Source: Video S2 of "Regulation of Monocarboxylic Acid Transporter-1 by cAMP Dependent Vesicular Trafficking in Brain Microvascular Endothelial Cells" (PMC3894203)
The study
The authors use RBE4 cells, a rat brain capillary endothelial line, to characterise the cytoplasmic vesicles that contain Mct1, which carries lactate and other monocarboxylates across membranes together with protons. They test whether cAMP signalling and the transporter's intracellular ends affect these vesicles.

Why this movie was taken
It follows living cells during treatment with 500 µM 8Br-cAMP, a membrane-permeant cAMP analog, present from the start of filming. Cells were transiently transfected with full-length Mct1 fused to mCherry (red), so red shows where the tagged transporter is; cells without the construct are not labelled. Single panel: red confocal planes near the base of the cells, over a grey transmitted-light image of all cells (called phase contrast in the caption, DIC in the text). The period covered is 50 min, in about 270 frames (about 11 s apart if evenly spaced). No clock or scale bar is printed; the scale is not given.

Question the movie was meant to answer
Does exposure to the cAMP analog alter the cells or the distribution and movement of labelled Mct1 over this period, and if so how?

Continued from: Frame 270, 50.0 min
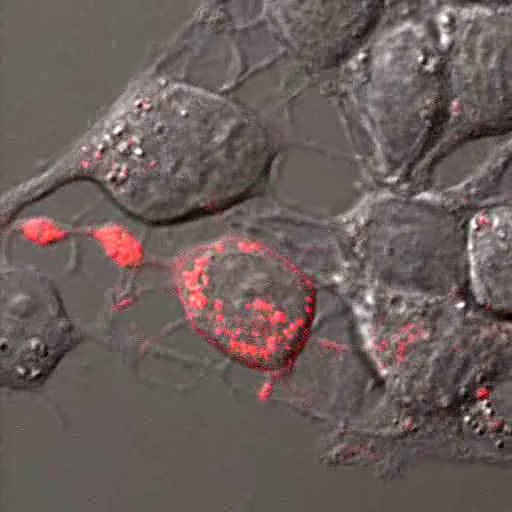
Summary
Mct1 carries monocarboxylates with protons across endothelial membranes, so its division between surface and vesicles should help set transport capacity. At 0 min the RBE4 cells form a spread island, and the single labelled cell holds most of its Mct1 in a dense pool in its tapered arm and in scattered carriers. From about 1.1 min contacts loosen, both beside this cell and between unlabelled cells; margins then retract, leaving Mct1-bearing fibres, and by 5.8 min the lower-left and right neighbours have clearly drawn in. The arm pinches from about 6 min, becoming two Mct1-filled beads by 13.2 min. The labelled cell loses about a third of its spread area between 5.8 and 17 min, then holds nearly constant, while its neighbours retract slowly and intermittently to about 49 min. Mct1 carriers gather, loosen and form short rows near the cortex, ending partly as a peripheral arc and lower band. In other cells, cAMP inactivates RhoA through PKA and rounds the cell body (PMC3510439); loss of stress fibres and adhesions would suit this sequence, but neither was imaged.

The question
Partly. Cell shape clearly changes during exposure: compare 0.0 with 5.8 and 16.9 min. Unlabelled cells respond too, so Mct1 overexpression alone cannot explain it. Mct1's distribution also changes, from an arm pool and scattered puncta to beads and perinuclear or cortical groups, but much of this follows the cell's changing shape. Carriers keep moving locally; whether the analog alters their speed or direction is unresolved. In RBE4 cells cAMP has been reported to internalise Mct1 (cited in PMC13566832). Here the haze over the cell's middle falls to about a fifth between 5.8 and 16.9 min while the thin border line persists; rounding away from the imaged plane could do this, so neither net internalisation nor net insertion is shown. With one labelled cell, no pretreatment period and no matched untreated control, cAMP causation remains unproven.

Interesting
1. Intercellular gaps open within minutes and persist, although cAMP stabilises endothelial barriers elsewhere through Epac1 (PMC7601253). PKA-driven loss of adhesion may dominate in RBE4 cells, but the onset is faster than the rounding first detected at 1 h in prostate cells (PMC3510439), so disturbance at the start of filming or light stress should be excluded. The gaps are clear; their cause is uncertain. Test vehicle and unilluminated controls, PKA- or Epac-selective analogs, and imaging of junctions, actin and RhoA activity.

2. The arm pearls, yet its beads retain Mct1 for over 35 min. Their signal falls and recovers in step, which points to shared changes of focus or height rather than drainage. A weakened cortex under membrane tension could bead the arm and trap carriers behind narrow necks. Beading is certain; trapping is moderately likely. Image actin and microtubules, and bleach one bead to test exchange.

3. Mct1-bearing fibres survive retraction, and branched signal persists over the right neighbour. These could be anchored membrane or material left behind; I am fairly confident about the fibres, but not about the branched signal's origin. Test with a membrane dye, surface labelling of Mct1, z-stacks and untransfected controls for autofluorescence.

